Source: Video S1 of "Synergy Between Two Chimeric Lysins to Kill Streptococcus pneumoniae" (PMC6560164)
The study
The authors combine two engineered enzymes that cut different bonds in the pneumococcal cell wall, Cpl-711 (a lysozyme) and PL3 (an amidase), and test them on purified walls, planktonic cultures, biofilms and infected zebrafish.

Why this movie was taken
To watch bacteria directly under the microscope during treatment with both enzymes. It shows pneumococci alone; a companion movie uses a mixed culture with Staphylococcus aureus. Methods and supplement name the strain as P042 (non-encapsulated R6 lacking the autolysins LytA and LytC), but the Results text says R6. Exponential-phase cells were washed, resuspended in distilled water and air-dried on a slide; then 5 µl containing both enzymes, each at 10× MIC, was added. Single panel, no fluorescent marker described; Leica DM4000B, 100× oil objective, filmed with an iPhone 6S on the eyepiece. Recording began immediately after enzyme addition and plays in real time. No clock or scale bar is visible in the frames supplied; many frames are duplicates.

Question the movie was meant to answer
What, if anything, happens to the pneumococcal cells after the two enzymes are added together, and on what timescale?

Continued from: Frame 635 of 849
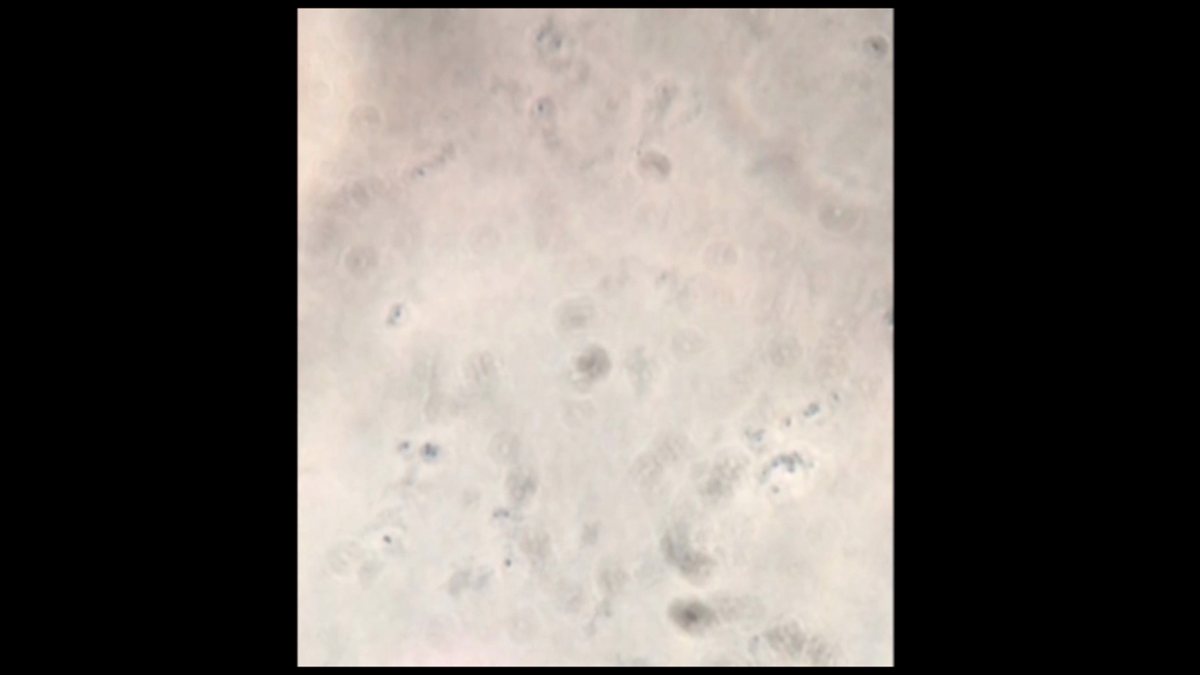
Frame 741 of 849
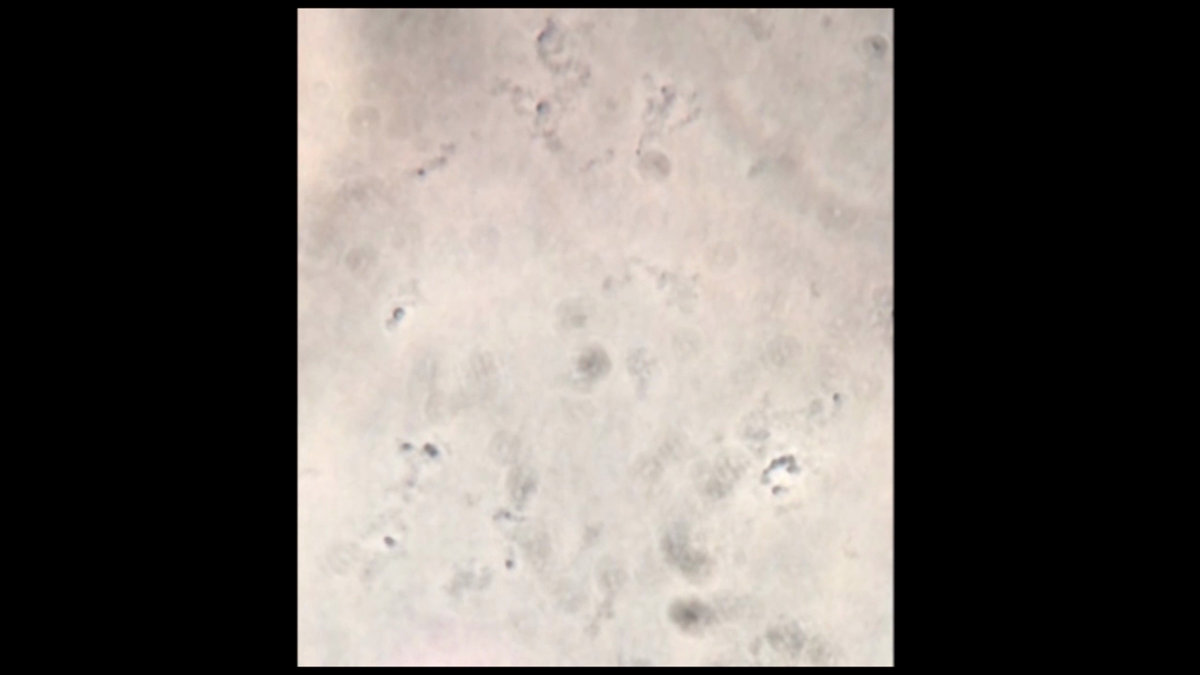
Lysis is tailing off, probably because few pneumococci are left to rupture. In the group at the upper right of the large tangle, the dark pair pales early to a ghost. The small dark body beside it disappears about a second later at 30 frames per second, and the tangle's core arc loses its outer end. Over the last 2 seconds or so, no further cell clearly empties. The remaining core, one cell of the straight chain and a few isolated bodies stay dark.

A refocus about a second into the interval sharpens the remains of the upper clusters, so their added contrast is not recovery of lysed cells. Their outlines still trace the former chains, supporting the idea that envelope material stays on the glass after the cytoplasm escapes. In the outermost body of the upper-right group, the refocus shows one compact dark cell and no dark partner, so its other cell really did empty. The single cell left in the Y-shaped cluster is likewise dark and compact.

Some small dark bodies may be intact survivors, others condensed remnants; contrast alone cannot establish viability.

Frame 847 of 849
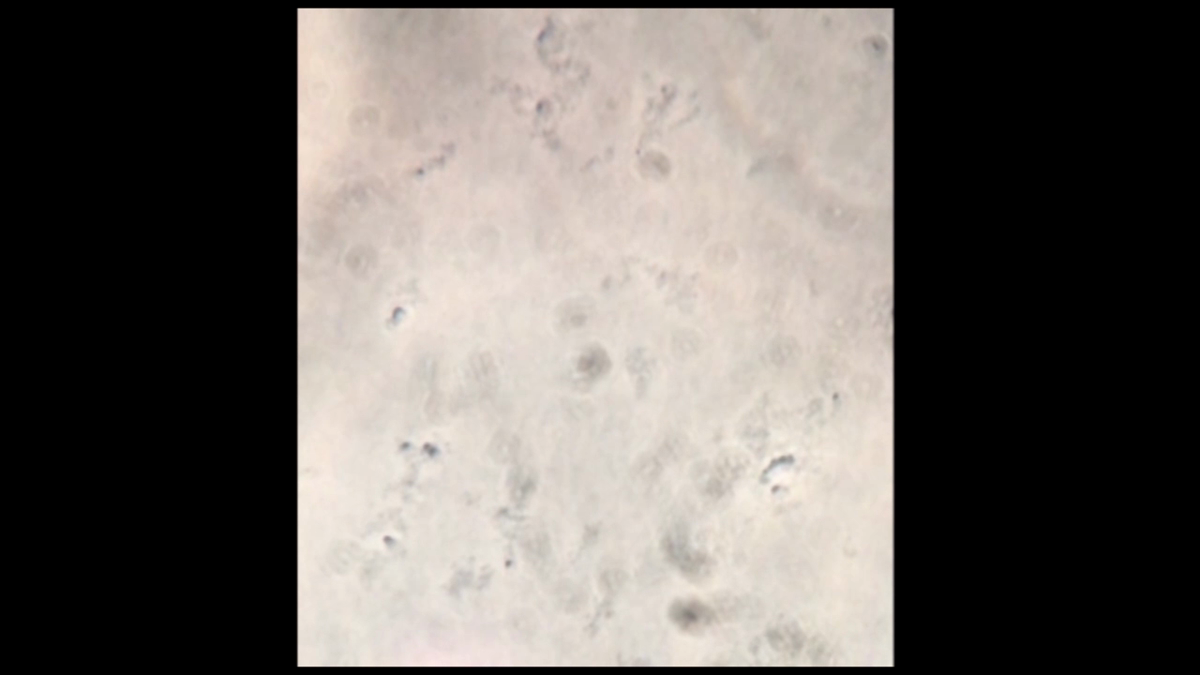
The last clear losses are in the core of the large tangle, where one or two pneumococci on the arc's inner side pale about 2 seconds into the interval, at 30 frames per second. The arc is left as a thinner dark strip, while the small body below it persists. Even this late, the enzymes are probably still bringing individual walls to the rupture threshold. The remaining piece of the straight chain and several isolated dark bodies hold on, and their slight softening is no more than the field-wide loss of focus.

Over roughly 28 seconds of recording, most in-focus cells have gone from dark to ghosts, each within a fraction of a second but at widely staggered times. This is what progressive wall cutting followed by sudden osmotic rupture would produce. Without untreated or single-enzyme fields, the movie cannot demonstrate synergy or exclude a contribution from water and drying, and the few dark bodies left are not proven survivors.

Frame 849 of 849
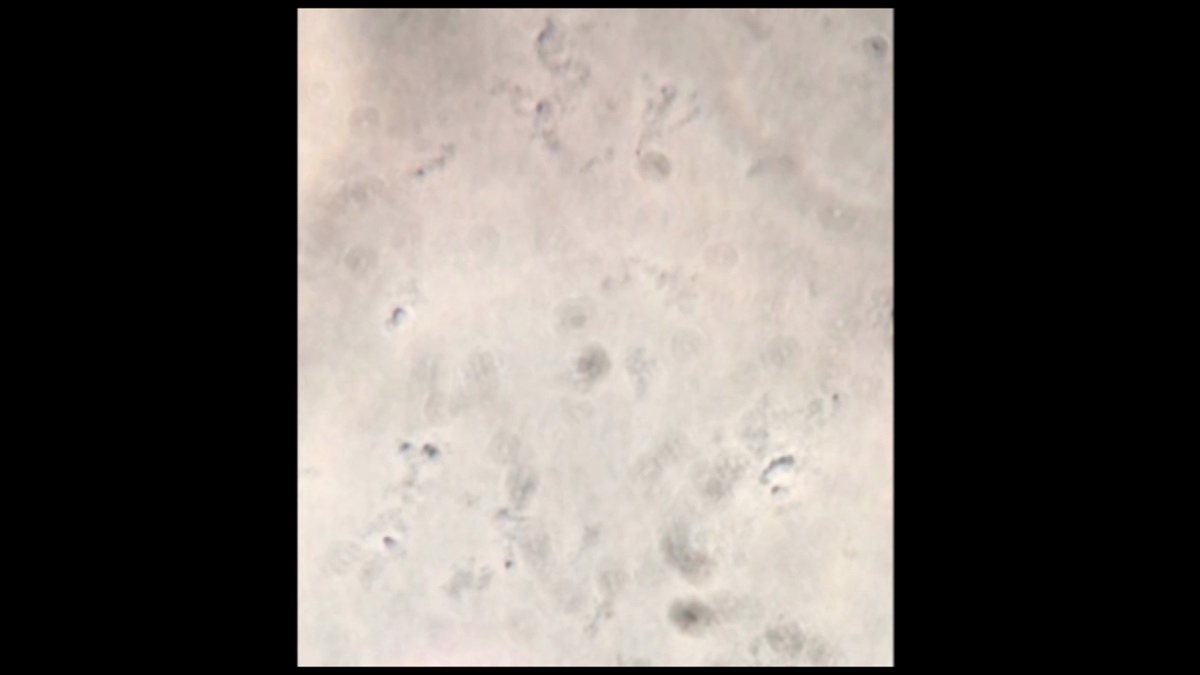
No pneumococcus visibly lyses in this last interval, less than 0.1 seconds at 30 frames per second. The remaining arc of the large tangle's core, the small body below it, the last piece of the straight chain and the isolated dark bodies all keep their contrast, and the ghosts do not change.

That tells us little about whether the enzymes have finished. One rupture takes a tenth to about half a second, and late ruptures were already seconds apart, so so short a window would probably catch none even if wall cutting continued. The recording therefore ends with a few dark bodies unresolved: some may be cells still below the rupture threshold, others condensed remnants. Because several earlier long-lasting cells did eventually empty, delay remains as plausible as resistance, but only a longer recording or a viability test could decide.

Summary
Each pneumococcus is a pressurised compartment held in by its peptidoglycan mesh. Cpl-711 is known to cut the glycan strands and PL3 to cut the peptide stems from them. As cuts accumulate, turgor probably ruptures the membrane and dense cytoplasm escapes, turning a dark cell into a pale ghost. At the start (frame 1) most pairs, chains and tangles are dark. The first cells empty within a second (at an assumed 30 frames per second), but by frame 107, about 3.5 s, only about 15% of the dark cell area is lost. Lysis then runs fastest, and roughly half is gone by about 7 s (frame 201). By about 8–10 s (frames 245–317) chains are gapped, yet one exposed straight chain, stripped of its side branches, is still whole. Its ends fail near 14 s, the large tangle's core thins by about 18 s, and the central pair's survivor empties near 18.5 s. Individual cells keep steady contrast, then fade within roughly 0.1–0.7 s, but at widely staggered times. By 28 s (frame 849) mostly ghosts remain, with part of the tangle's core and a few isolated dark bodies.

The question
After both enzymes are added, most in-focus pneumococci lyse in place within about 28 s, starting within the first second; single cells empty in well under a second. Frames 1, 201, 317, 635 and 849 show the progressive loss. The movie answers what happens and how fast clearly for this field, provided playback is about 30 frames per second and recording began at enzyme addition. It answers the cause only partly. In the companion mixed-culture movie, compact pairs and tetrads, presumably S. aureus, stay dark over the same time while chains empty, so the treatment does not lyse every cell. S. aureus has a different wall, however, so this does not exclude damage to pneumococci from drying and rewetting in water. Without untreated or single-enzyme fields, synergy cannot be shown. The dark bodies left in frame 849 are of unknown viability, so complete killing is not shown.

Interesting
1. Joined or neighbouring cells rupture many seconds apart; the central pair, from one chain, lysed about 11 s apart. Wall age, growth stage or local enzyme dose could set each threshold. The asynchrony is clear, the cause a guess. Labelling new wall with fluorescent D-amino acids and tracking labelled enzyme on each cell before lysis would test this.

2. Ghosts still trace former chains in frame 849. Enough envelope may survive to hold outlines, so rupture may need only local wall failure. I am fairly confident of the ghosts, less so of their composition. Wall and membrane stains, or electron microscopy of samples fixed at intervals, would show what remains.

3. Small, compact dark bodies persist among ghosts and in the open, for example at lower left in frames 635 and 849. They could be delayed cells, tolerant cells or condensed remnants; I cannot distinguish these. Longer recording with membrane-potential and DNA dyes, followed by enzyme washout and regrowth, would help.

